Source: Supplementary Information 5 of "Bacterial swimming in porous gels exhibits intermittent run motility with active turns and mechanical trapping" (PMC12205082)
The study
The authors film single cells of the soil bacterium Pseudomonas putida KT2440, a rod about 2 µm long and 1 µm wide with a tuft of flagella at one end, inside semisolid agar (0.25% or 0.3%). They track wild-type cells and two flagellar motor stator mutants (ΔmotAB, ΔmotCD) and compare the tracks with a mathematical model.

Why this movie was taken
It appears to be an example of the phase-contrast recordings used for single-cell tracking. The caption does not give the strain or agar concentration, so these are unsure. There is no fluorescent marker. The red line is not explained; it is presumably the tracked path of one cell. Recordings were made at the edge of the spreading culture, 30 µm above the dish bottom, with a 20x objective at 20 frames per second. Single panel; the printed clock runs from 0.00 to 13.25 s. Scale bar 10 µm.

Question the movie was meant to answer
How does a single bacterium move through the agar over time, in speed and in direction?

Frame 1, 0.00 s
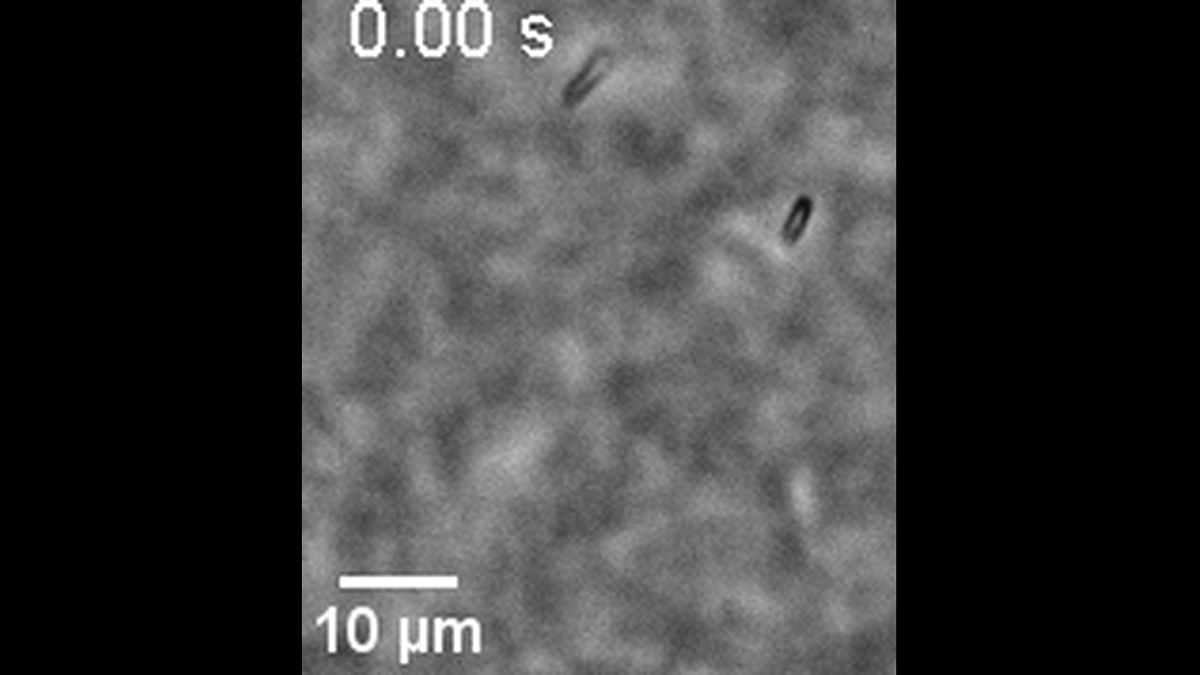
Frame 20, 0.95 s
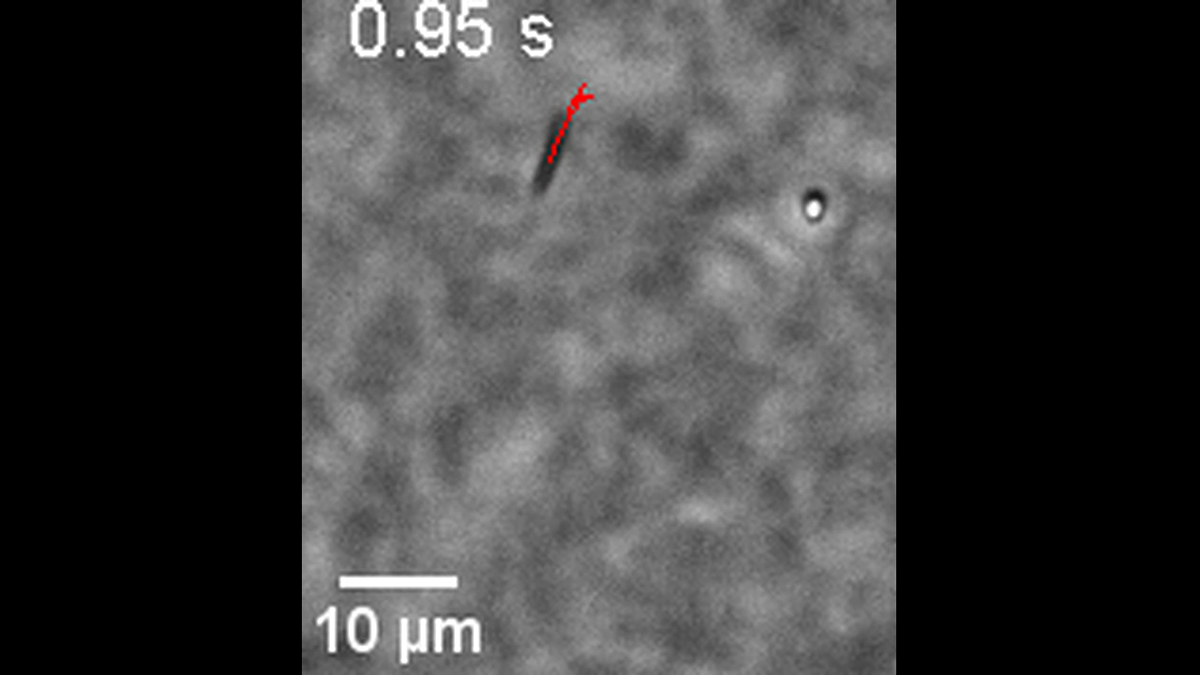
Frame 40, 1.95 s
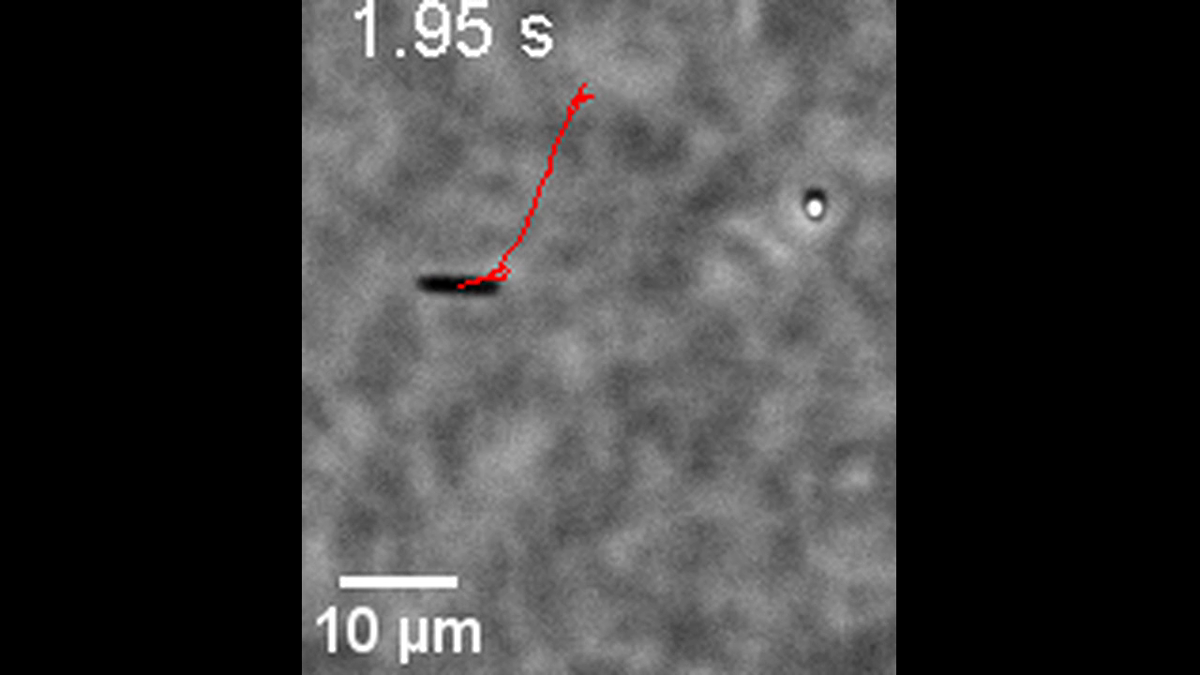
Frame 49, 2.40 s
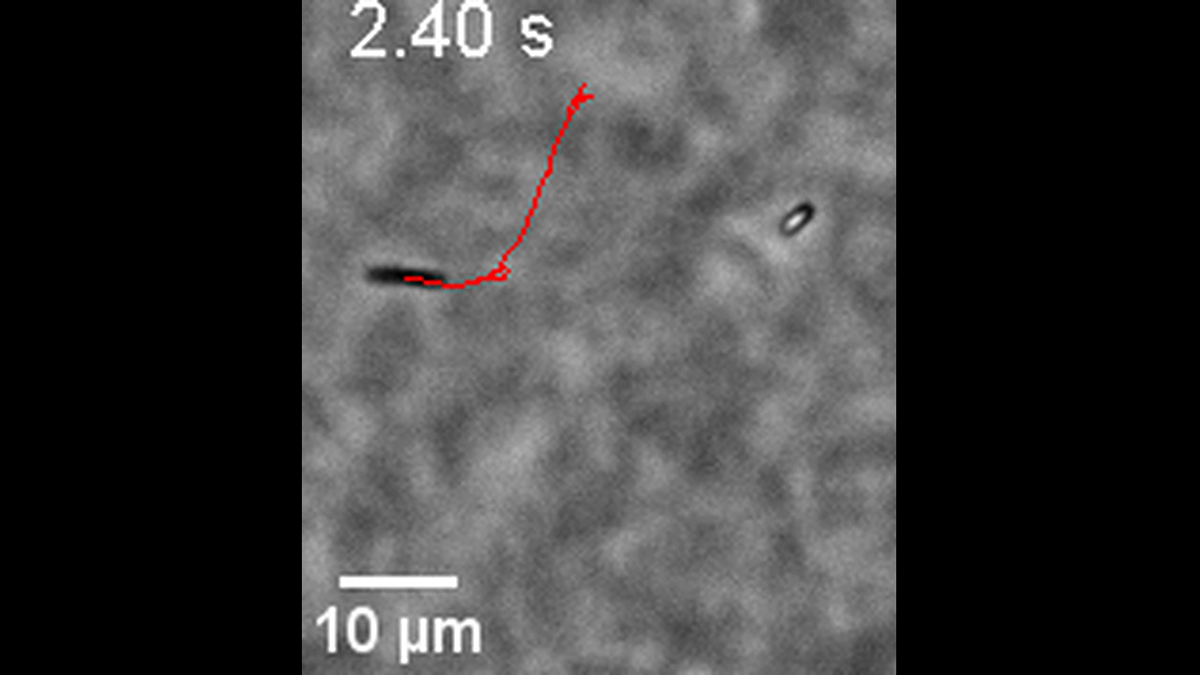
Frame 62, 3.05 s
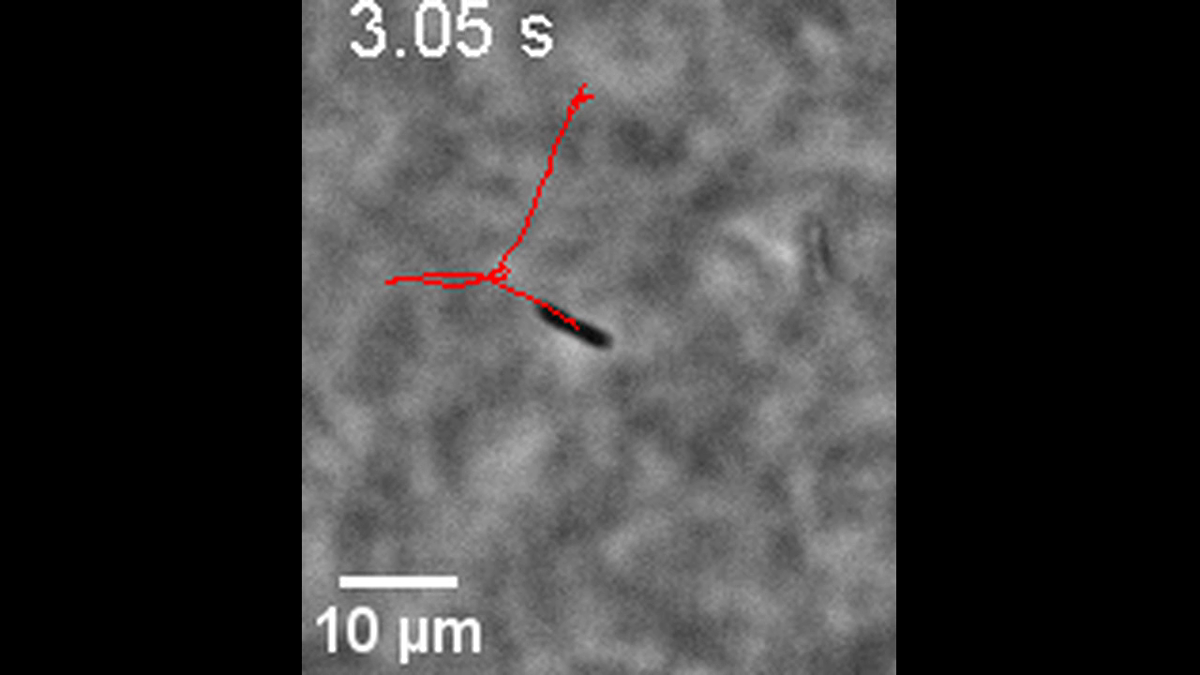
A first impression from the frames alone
The two long 'backward' runs are led by opposite poles, and steps of about 60 µm/s occur only with one of them. Following pole identity through the notes: one pole (A) leads from 0 to about 2.55 s. The full reversal at about 2.6 s puts the other pole (B) in front, and B is the pole later called 'original front'. So the roughly 40 µm/s run at 2.60-3.05 s is B-led, while the roughly 40 µm/s run at 7.95-8.25 s is A-led. The summary pooled them as 'backward' against 'forward' runs, so that contrast cannot report one flagellar mode. Re-sorted, the steps near 60 µm/s (2.60-2.75, 4.65-4.75, 6.15, 8.95 s) are all B-led. A-led runs reach about 20-30 µm/s early on and 40-50 µm/s at most. Inference: the flagellated pole may trail when B leads (pushing), and A-led motion may mix pulling with slower wrapped swimming. B-led time is longer, so sampling alone could also give it the fastest steps.

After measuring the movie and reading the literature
Both cell ends can lead at similar speeds
One bacterium in soft agar swam with either end in front; its four fastest runs were all led by the same end, but the other end came close to that speed, and with only 17 runs the difference could be chance.

What cannot be tested comes first: the flagella and the gel are invisible here, so neither the swimming mode nor the free stretches of a run can be identified. The first reader's flagellar explanation is therefore untested.

A Pseudomonas putida cell carries flagella at one end and can swim with that end behind or in front. The first reader followed one cell in agar and proposed that two 'backward' runs were led by opposite ends, and that only one end leads the fastest bursts.

The first part holds. In 266 tracked frames the body axis never jumps by more than 30° before the last, and the cell never turns end-on (close-ups). Pole B leads the run at 2.55-2.95 s and pole A the run at 7.95-8.30 s, so pooling them says nothing about one flagellar mode. B also leads short moves before 2.1 s, which the first reader missed.

The second part is weaker. Peaks above 60 µm/s occur in 4 of 10 B-led runs and 0 of 7 A-led runs. In favour of the claim, steps above 58 µm/s are seven to none, and the chance that the top four runs are all B is about 0.09. Against it, A makes steps of 56.3 µm/s at 0.90-0.95 s and 54.0 at 8.15-8.20 s, not 20-30 early and at most 50. A second way of measuring shifts steps by more than the gap between 56 and 60. Run peaks (median 35 and 48) do not differ clearly (p=0.11), nor do run means (p=0.31), although 17 runs from one cell could hide a real difference.

The other movies are mixed. MOESM3 has bursts of 77 and 65 µm/s led by opposite poles, by automatic tracking not checked frame by frame. MOESM1 points the same way with unsafe identity. MOESM2 shows a skew like the main movie's (57 against 74). MOESM4 has runs from one pole only. None shows an exclusive effect.

In liquid, pushing and pulling did not differ detectably in speed, while wrapped swimming was slower. A slower A pole by wrapping is possible, but A also exceeds 50 µm/s. The unusually long body leaves open a cell close to division. The simplest account, an inference, is a cell that reverses often and whose speed depends on how open its path is.

The source paper shows reversals (Fig. 3), bursts to about 60 µm/s (Fig. 1A), broad run speeds (Fig. 4B) and all three modes in agar. It does not, in what I read, sort runs by leading pole; Figs 2 and 5 were not viewed. Speed changes at reversals were already known in this species.

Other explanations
1. Push versus a pull/wrapped mixture (first reader), about 20%. For: wrapped runs average 15.5 µm/s against 25.4 push and 29.0 pull in liquid; several A runs sit at 20-30; top B runs are faster. Against: no push/pull difference was detected in liquid; A reaches 54-56; several B runs are also 20-30. Needs labelled flagella; untested. 
2. Long or pre-divisional cell, perhaps flagellated at both poles, about 10%. For: measured length about 7 µm (5-7 at half maximum) against the stated 2 µm, and a bend in frame 41. Against: no visible septum; blur and halo add length. Untested. 
3. Motion out of focus lowering projected speed, about 5%: length drops to 4-5 µm at 5.2-6 s and after 12 s, but not in the fastest runs. 
4. Hidden pole swap, under 3% before 12 s. 
5. Tracking or blur error: does not create the B bursts, but could move 54-56 to 60, so the cutoff is unsafe.

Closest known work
Nearest: PMC5711944 (Hintsche 2017, opened): P. putida in liquid with labelled flagella; push 25.4, pull 29.0 (no detected difference), wrapped 15.5 µm/s; the introduction says the cell may switch between two speeds on reversal, not at every reversal. Same: species and reversals with speed change. Different: liquid, flagella seen. What is left as new: at most an unproved hint, in one cell, that the top speeds go with one leading pole in agar. 
PMC9765564 (Pfeifer 2022, opened): run speed 23.85 µm/s for wild type in 0.25% agar; two alternating speeds restated; not sorted by leading pole in the passages read. 
PMC13507449 (opened): assigns modes from flagella-to-body vectors, the test missing here; shear flow, not agar. 
PMC7834020 (abstract only): H. pylori swims faster in one rotation direction; another species. 
PMC12205082: source paper, opened.

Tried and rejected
Hidden body flip: rejected by axis continuity and length. Repeated or spliced frames: none. Longer sampling of B as the reason: rejected, 43 A and 47 B moving steps. First tracking run on the other movies returned no output; rerun at half resolution. Apparent steps of 89-103 µm/s in MOESM2 and MOESM3 fall at ambiguous frames and are not used. Half-maximum pole tracking is noisy where the poles disagree and is used only as a sensitivity check. Not run: unobstructed-only comparison, labelled flagella, many cells (not possible with these data).

